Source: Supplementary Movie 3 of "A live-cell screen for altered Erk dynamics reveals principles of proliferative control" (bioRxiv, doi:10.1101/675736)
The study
The authors screen 429 kinase inhibitors on cultured primary mouse epidermal keratinocytes, following the activity of the kinase Erk over time in single live cells.

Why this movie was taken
It shows example wells for the screen. Four panels, left to right: DMSO (vehicle control), lapatinib (EGFR inhibitor, labelled Class 1), GDC-0879 (B-Raf inhibitor, Class 2) and tivozanib (VEGFR inhibitor, Class 3). The classes are the authors' groupings of drugs by their effect on Erk dynamics. Inhibitors are at 2.5 µM, in medium without growth factors. The grey signal is KTR-BFP, an Erk activity reporter: it is in the nucleus when Erk activity is low and moves to the cytoplasm when Erk is active, so a bright nucleus means low activity and a dark nucleus with brighter cytoplasm means high activity. The cells also carry a nuclear marker, H2B-RFP, not shown. Spinning-disk confocal, 10X objective, one frame every 3 min for 5 h; the screen methods say imaging was carried out 30 min after drug addition. Timer hh:mm; scale bar 30 µm.

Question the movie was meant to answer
How does Erk activity behave over time in keratinocytes under each inhibitor, compared with the DMSO control?

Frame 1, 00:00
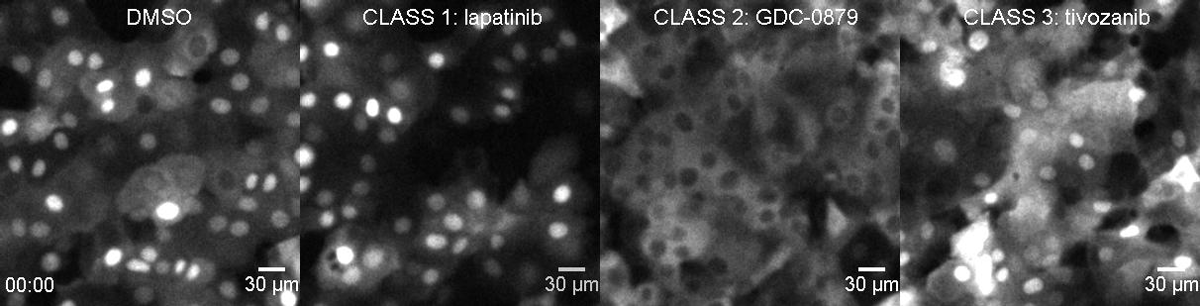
These mouse epidermal keratinocytes form a patchy monolayer in which each cell reports its own Erk activity. Erk sits at the end of a relay in which EGFR activates Ras, then Raf, MEK and Erk. Active Erk phosphorylates the KTR and shifts its balance from nuclear import to export, so the reporter's location, rather than its total brightness, gives the reading. Without added growth factors, keratinocytes are known from other work to fire sporadic Erk pulses, probably driven by ligands they release themselves. The inhibitors test which parts of the relay sustain or shape those pulses.

About 30 minutes into treatment, the wells already differ. Most DMSO cells are at low Erk, with KTR-filled nuclei, but a few have dark nuclei ringed by reporter, so activity is not synchronised. Nearly all readable lapatinib cells retain nuclear KTR, as expected if EGFR input is blocked. GDC-0879 cells almost uniformly exclude it, so Erk is high despite a Raf inhibitor. This probably reflects paradoxical activation, in which drug-bound B-Raf activates a partner Raf in its dimer. Tivozanib cells mostly show nuclear KTR; their larger dark patches exceed nuclear size and are probably gaps or weak expressers. One frame cannot reveal pulsing.

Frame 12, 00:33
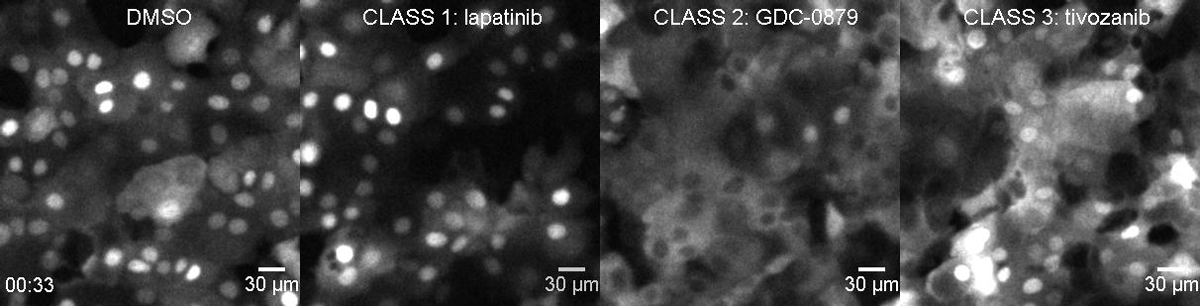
Erk pulses in the DMSO control while some of its cells divide. The bright upper-centre nucleus loses about a third of its KTR contrast by 00:24 and refills by 00:36 at the latest, and a nucleus at the left loses over half by 00:24-00:27, while nearby nuclei stay filled, so pulses are brief and largely cell-autonomous. Changes within minutes fit phosphorylation and dephosphorylation of existing KTR.

Other DMSO cells only look like pulses. One at the top edge excludes KTR at 00:18-00:21, and one beside the large central cell at 00:00-00:06; in each the nuclear outline then vanishes, reporter spreads evenly and the cell condenses. This is probably mitotic entry. In other systems Cdk1 also drives the standard Erk KTR out of nuclei (PMC7615346).

Lapatinib cells keep nuclear KTR, suggesting pulses need EGFR. One upper-left cell excludes it at 00:15-00:18 and is even by 00:21, the same pattern.

GDC-0879 cells are losing their uniform high-Erk state: several centre-right nuclei fill from about 00:06-00:12 and left-hand ones even out. Erk-induced feedback probably opposes the paradoxical Raf drive, unevenly between cells.

In tivozanib, one central nucleus empties between 00:15 and 00:21 beside a neighbour that is also dark, and is refilling by 00:33.

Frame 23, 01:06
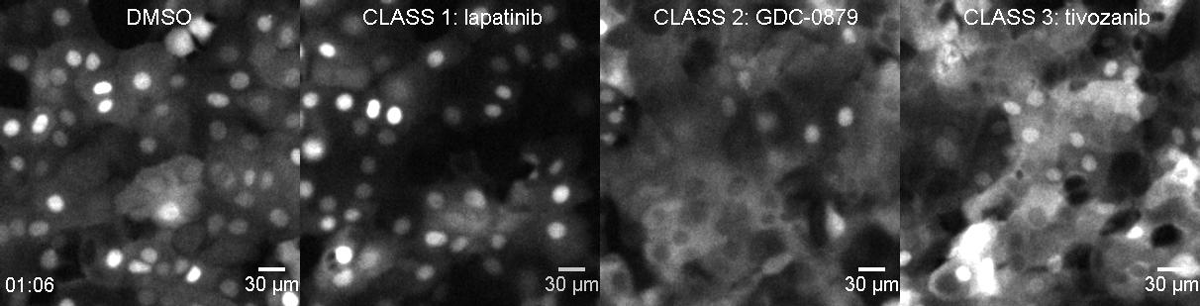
Tivozanib cells keep signalling and dividing. In the centre of that well, a cell with very little reporter rounds up from about 00:39, is a compact sphere by 00:54 and has split into two daughters by 01:06. Its overall darkness reflects weak expression, not Erk. Around it, Erk shifts in both directions: two nuclei just above fill with KTR by about 00:48, while several below and beside it lose KTR between 00:45 and 01:00. Erk dynamics therefore continue under this VEGFR inhibitor, probably through EGFR.

DMSO cells also divide: the condensed cell beside the large central one splits at about 00:51, and the top-edge cell at 01:03-01:06, which confirms that their earlier dark nuclei preceded mitosis. Nearby, the upper-centre nucleus and the two newly formed daughter nuclei beside it lose KTR together at 00:54-01:00 and begin refilling by 01:06, a pulse shared by neighbours.

Lapatinib interphase nuclei stay filled, so the block is sustained. A dividing cell at the right re-forms KTR-filled nuclei by 00:42, so mitosis can finish with Erk low. In GDC-0879, a few upper nuclei are filled and the lower ones still exclude KTR, but less sharply, so the dip in Erk is broad although incomplete.

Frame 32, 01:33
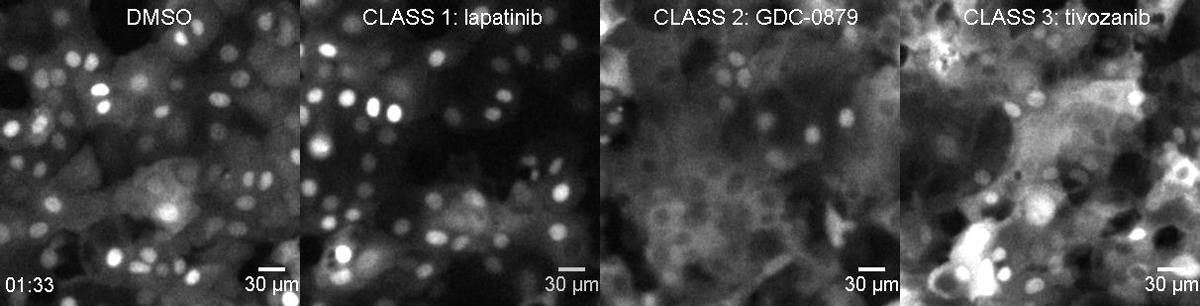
A tivozanib-treated keratinocyte enters mitosis. Its KTR-excluding nucleus, dark since about 00:36, is sharply outlined at 01:12-01:15, then the boundary vanishes by 01:18 and the cell becomes a bright sphere by 01:33. This fits nuclear envelope breakdown followed by rounding. The sudden mixing does not mean Erk switched off, since KTR cannot report Erk without a nuclear boundary, and the long exclusion beforehand may owe as much to late-G2 Cdk1 as to Erk.

Its interphase neighbours show true Erk changes. A cell to its left and two beside the very bright lower-left cluster regain nuclear KTR over the first 15-20 minutes. Above, one nucleus empties by 01:24 and an adjacent one by 01:30, so activation may pass between neighbours. In MDCK epithelium, EGFR ligands relay Erk activity this way (PMC8548211).

In DMSO, the upper-centre cell stays filled to 01:18, then loses KTR by 01:27, a repeat pulse, while the top-edge daughters rebuild KTR-filled nuclei by 01:24. A cell left of the large central one excludes KTR at 01:15-01:21 and is even by 01:24, probably entering mitosis. The lapatinib upper-left cell divides at about 01:18 with KTR-filled daughters; its neighbours stay low. Many lower GDC-0879 nuclei still exclude KTR while an upper cluster stays filled, an uneven response.

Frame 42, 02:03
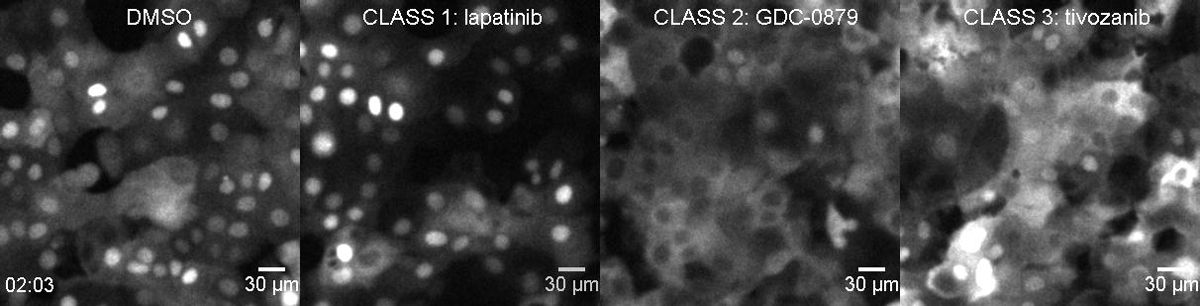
Erk keeps switching on and off within minutes in tivozanib-treated cells. Left of the mitotic cell, a small cell loses nuclear KTR by 01:39 and regains it by 01:54, a complete pulse of about 15 minutes. To its upper right, two neighbouring nuclei fill by 01:42; one empties again by 02:03 while the other stays filled, so even adjacent cells are not locked together. The mitotic sphere pinches into two lobes around 01:54 and flattens by 02:03, with a dark seam probably marking the new daughter boundary.

GDC-0879 cells are swinging back to high Erk: left-hand nuclei that had evened out exclude KTR again from about 01:51, one bright centre-right nucleus loses it by 02:00 and the upper cluster is fading, although another centre-right nucleus is still filled. The earlier filling was therefore a temporary dip, perhaps from feedback that then relaxed while paradoxical Raf drive persisted.

In DMSO, the upper-centre cell refills by 01:42 and empties again by 02:03, so it pulses repeatedly, and the condensed cell left of the large one cleaves at 02:03. Lapatinib nuclei remain filled, except that one lower-left cell excludes KTR at 02:00-02:03. Another lapatinib cell did this just before dividing, so approaching mitosis is more likely than escape from EGFR block.

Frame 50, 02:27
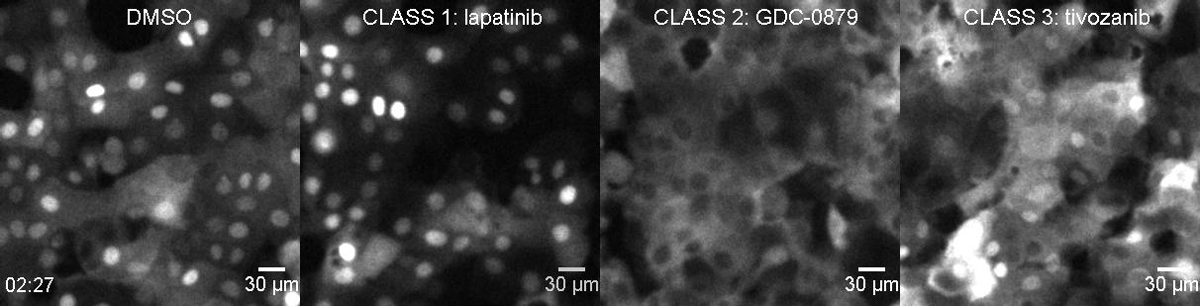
Division resets the reporter in tivozanib-treated cells. By about 02:15, two KTR-bright nuclei appear on either side of the seam in the divided cell and persist, so the daughters have probably rebuilt their nuclear envelopes and re-entered interphase with low Erk. Mitosis likewise erases Erk activity in zebrafish embryos (PMC7615346). To their upper right, the two neighbours swap states: the previously emptied nucleus fills by 02:18-02:24, while the other loses KTR between 02:15 and 02:18. A small cell left of the daughters empties between 02:15 and 02:24, starting a new pulse.

In DMSO, several adjacent cells in the bottom row lose nuclear KTR between 02:15 and 02:24, one after another, a local cluster of activation that could reflect shared ligand, while the upper-centre cell has refilled by 02:24. The daughters left of the large cell form KTR-filled nuclei by 02:24, and a cell beside them cleaves.

GDC-0879 cells now exclude KTR almost everywhere, strengthening the case for sustained Raf drive. One at the left edge excludes it sharply at 02:06, becomes even by 02:12 and rounds up, so mitosis proceeds here too. Lapatinib cells remain low. The lower-left cell loses its dark nucleus in one step at 02:09 and stays evenly filled with a compact outline, so it has probably entered mitosis.

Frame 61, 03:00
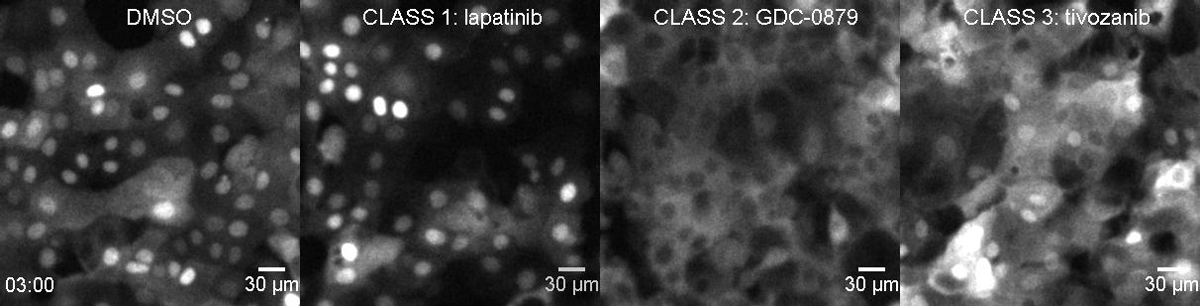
Tivozanib-treated cells are completing full Erk pulses, and nearby cells are now partly coordinated. The KTR-filled nucleus at the edge of the bright sheet and another a few cells below-left both empty between 02:33 and 02:42, then refill by 03:00. In each, Erk is up for roughly 15-20 minutes. The new daughters dip too: the lower nucleus evens out by 02:36 and the upper by 02:45, and both refill by 03:00, a first, partial activation soon after division. As these recover, two lower neighbours lose nuclear KTR between 02:48 and 03:00, so activation is staggered. Released EGFR ligand could pass it between cells, but independent timing would look similar. The very bright expresser switches on by 02:39 and still excludes KTR at 03:00, so pulse length varies.

In DMSO, the bottom-row cluster refills by about 02:39-02:42, so that local activation was transient, and a cell at the right excludes KTR at 02:36-02:39, then condenses, probably for mitosis.

GDC-0879 nuclei remain dark almost everywhere, supporting sustained drive; the rounded left-edge cell cleaves at 02:48 and a weakly expressing cell at 02:30-02:36. Lapatinib nuclei stay filled, except that one left-hand cell loses its nuclear boundary between 02:48 and 02:54 and becomes compact, without a dark-nucleus stage, which fits mitosis and not Erk activation.

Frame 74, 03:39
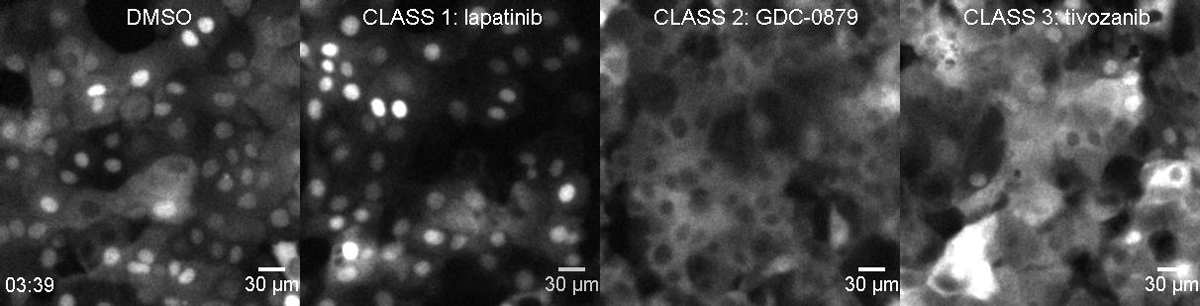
Tivozanib-treated cells now switch Erk on across much of the centre, neighbour after neighbour. To the upper right, one nucleus loses KTR by 03:12 while the one below it refills, then empties again by 03:30. A lower group shows clear dark nuclei by 03:27. The paired bright nuclei, probably the daughters of the earlier division, fire separately: the lower empties between 03:18 and 03:27, the upper only by 03:39, the same order as in their first dip. The spread suggests shared input, perhaps released EGFR ligand, but the stagger means each cell still sets its own threshold or refractory time. The lower group fades toward even filling by 03:39, so its Erk may already be falling.

In DMSO, the upper-centre nucleus empties by 03:18 and refills by 03:39, while far-left cells exclude KTR at 03:21-03:30. The condensed right-hand cell cleaves at 03:15.

Two lapatinib cells divide: the lower-left one lengthens at 03:03 and shows two KTR-filled nuclei by about 03:27, and the left-hand one cleaves at 03:21-03:24, with nuclei filling by 03:39. Their Erk is therefore low as they re-enter interphase. GDC-0879 cells stay high, and a daughter at the left edge excludes KTR by about 03:15, half an hour after cleavage, so sustained Raf drive seems to restore Erk quickly after mitosis.

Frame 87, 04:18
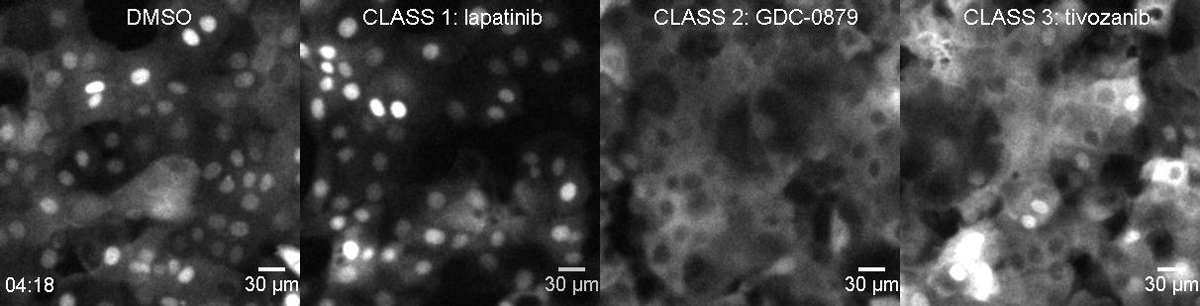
Tivozanib-treated cells continue to end and restart Erk pulses on individual schedules. The paired daughter nuclei switch off in the order they fired: the lower refills with KTR by 03:45, the upper only by 04:00, and both stay filled to 04:18. That lag suggests separate cytoplasms, each timing its own burst and feedback, although no boundary between them is clear now. To their upper right, one nucleus excludes KTR throughout, while the cell just below it is filled at 03:51, empty at 03:57-04:00 and filled again by 04:12, so pulse length varies greatly between neighbours. The very bright expresser evens out by about 04:00 but excludes KTR again by 04:15, so its off-phase is short. Below the daughters, several nuclei darken by 04:12-04:18, a fresh local activation that leaves the daughters unaffected, perhaps because they are refractory.

In DMSO, the upper-centre nucleus empties at 03:54-04:00 and refills after 04:06. A rounded cell just below it divides at about 04:00, and the bright nucleus at the large central cell, which has dimmed and recovered before, fades again from about 03:48 to 04:18.

GDC-0879 stays high and lapatinib low, including both new lapatinib daughter pairs, consistent with continuous Raf drive and sustained EGFR block.

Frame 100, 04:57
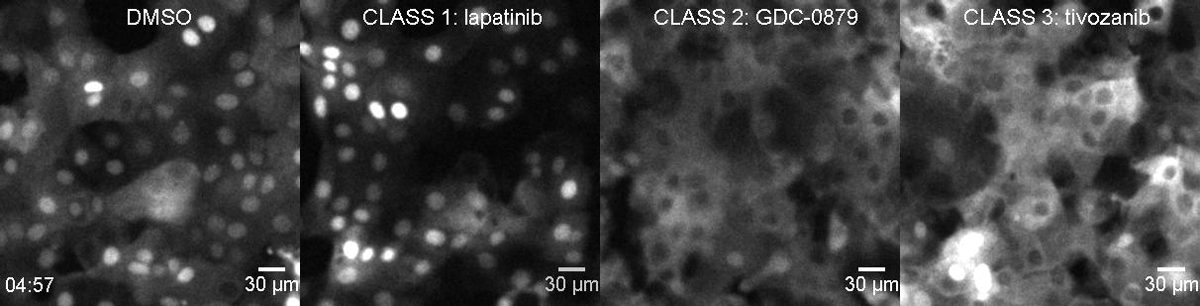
Tivozanib-treated cells fire another round of Erk activity, now including the paired nuclei that sat out the last one. The lower nucleus fades first, by about 04:24, and partly refills by 04:42-04:54. The upper stays KTR-filled to 04:36, evens out by 04:39 and excludes KTR at 04:42, eases, and excludes it again by 04:54. Silence followed by renewed firing fits a temporary refractory state, though a later ligand stimulus would look the same. To their upper right, one nucleus darkens at 04:24-04:27, relaxes to even, darkens again at 04:45 and is even by 04:57, so a second burst follows about 20 minutes after the first without full recovery between them. The filled nucleus in the bright upper sheet empties by 04:30, and several neighbours there share high Erk at the end.

In DMSO, the upper-centre nucleus is still filled at 04:24, dims by 04:33 and stays partly depleted. A far-left cell excludes KTR at 04:42-04:48 and recovers by 04:57.

Lapatinib nuclei remain filled and most GDC-0879 nuclei remain dark. So EGFR block silences pulses, GDC-0879 sustains Erk, and tivozanib leaves pulsing intact, with more cells active than in DMSO at this moment.

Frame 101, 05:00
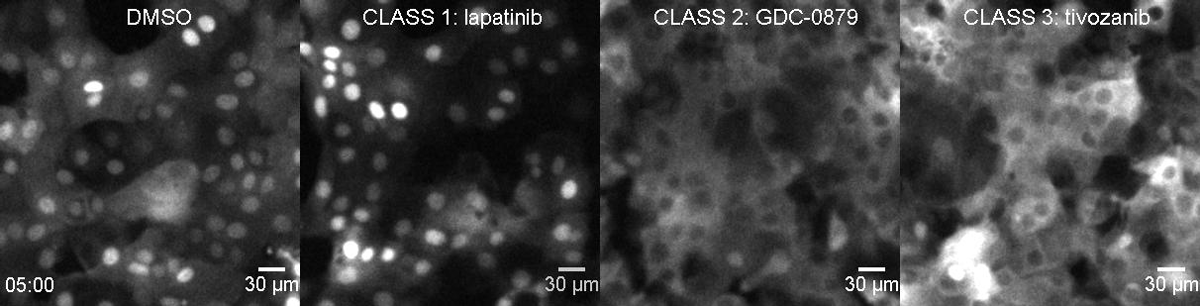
Tivozanib-treated cells mostly hold their states in this last three-minute step, with a few switching Erk on. The lower of the paired nuclei goes from nearly even filling to excluding KTR, joining its already dark partner, so both daughters of the earlier division are now active together for the first time after firing in sequence. A nucleus further up, toward the bright sheet, becomes clearly dark. In the very bright lower-left cluster, one nucleus no longer stands out from its cytoplasm, as expected if KTR is leaving it, although signal saturation hides how far this has gone. The bright expresser at the right still excludes KTR, as it has since about 04:15, so it is not newly activated. Because other nuclei, including that of the large dim cell, stay filled, the new activation is local; shared EGFR ligand could explain it, and so could chance. One frame cannot show how long it lasts.

DMSO remains mixed, lapatinib low and GDC-0879 high. Over five hours, pulsing therefore appears to need EGFR but not tivozanib's targets, while GDC-0879, after its early dip, replaces pulses with mostly sustained Erk activity.

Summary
In these keratinocytes, EGFR drives Ras, Raf, MEK and Erk, and active Erk moves KTR out of the nucleus within minutes. DMSO cells pulse sporadically: the upper-centre nucleus empties and refills repeatedly, with low points near 00:57, 01:27, 02:03, 02:51, 03:18 and 03:57, or roughly every 25-50 minutes, and a bottom-row group fires at 02:15-02:24 and recovers by about 02:40. Lapatinib interphase cells stay KTR-filled for five hours; the exceptions are cells entering mitosis. GDC-0879 cells begin almost uniformly high. Some nuclei fill from about 00:06, the rest exclude KTR less sharply by 01:15, and most are dark again by 02:03-02:27 and stay so. Paradoxical Raf activation, briefly opposed by feedback, would explain this. Tivozanib cells keep pulsing, often for 15-20 minutes, with staggered activation among neighbours. Cells divide in all four wells, so division does not stop within these hours even when Erk is held low.

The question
The movie answers this clearly for two drugs and partly for the third. DMSO gives asynchronous pulses on a mostly low background. Lapatinib holds Erk low: eight followed nuclei each stayed over twice as bright as their surroundings, while the DMSO upper-centre nucleus swung between three times and equal. Pulsing therefore appears to need EGFR-family signalling. GDC-0879 gives mostly sustained high Erk after a dip near 01:15. Tivozanib preserves pulses. It seems to have more active cells than DMSO at 04:57, but a rough count in initially KTR-filled nuclei gives about two drops per cell in both wells, so amplification is not established here. With one field per condition and no pre-drug baseline, the movie cannot establish variation between wells or the molecular targets responsible.

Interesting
First, some dark nuclei are not Erk pulses. In DMSO, tivozanib, GDC-0879 and even lapatinib (00:15-00:18 and 02:00-02:06), cells exclude KTR, lose the nuclear outline and then divide. Cdk1 can export the standard Erk KTR before mitosis (PMC7615346), so this probably reports late G2; real Erk activity is not excluded. The sequence is clear, the cause likely. A Cdk1-insensitive KTR or a Cdk1 inhibitor would test it.

Second, GDC-0879 cells dip and return to high Erk. The authors' separate GDC-0879 recording (Movie S4) shows a similar dip near 00:48-01:21, so it is probably a real response. Feedback may adapt while Raf drive persists; in Ras-mutant cancer cells this drug's activation of MEK needs C-Raf (PMC4769155). The dip is clear; its cause is uncertain. Imaging from before drug addition, with DUSP or Sprouty knockdown, could test this.

Third, neighbouring tivozanib cells activate in staggered groups, and the paired daughters go lower-first three times (02:36/02:45, 03:27/03:39, 04:24/04:39). EGFR ligand could relay activity, as in MDCK cells (PMC8548211), though chance clustering or inherited timing is possible; I am moderately unsure. Spatial correlation of tracked nuclei, with a metalloprotease inhibitor or ligand-blocking antibody, would discriminate.

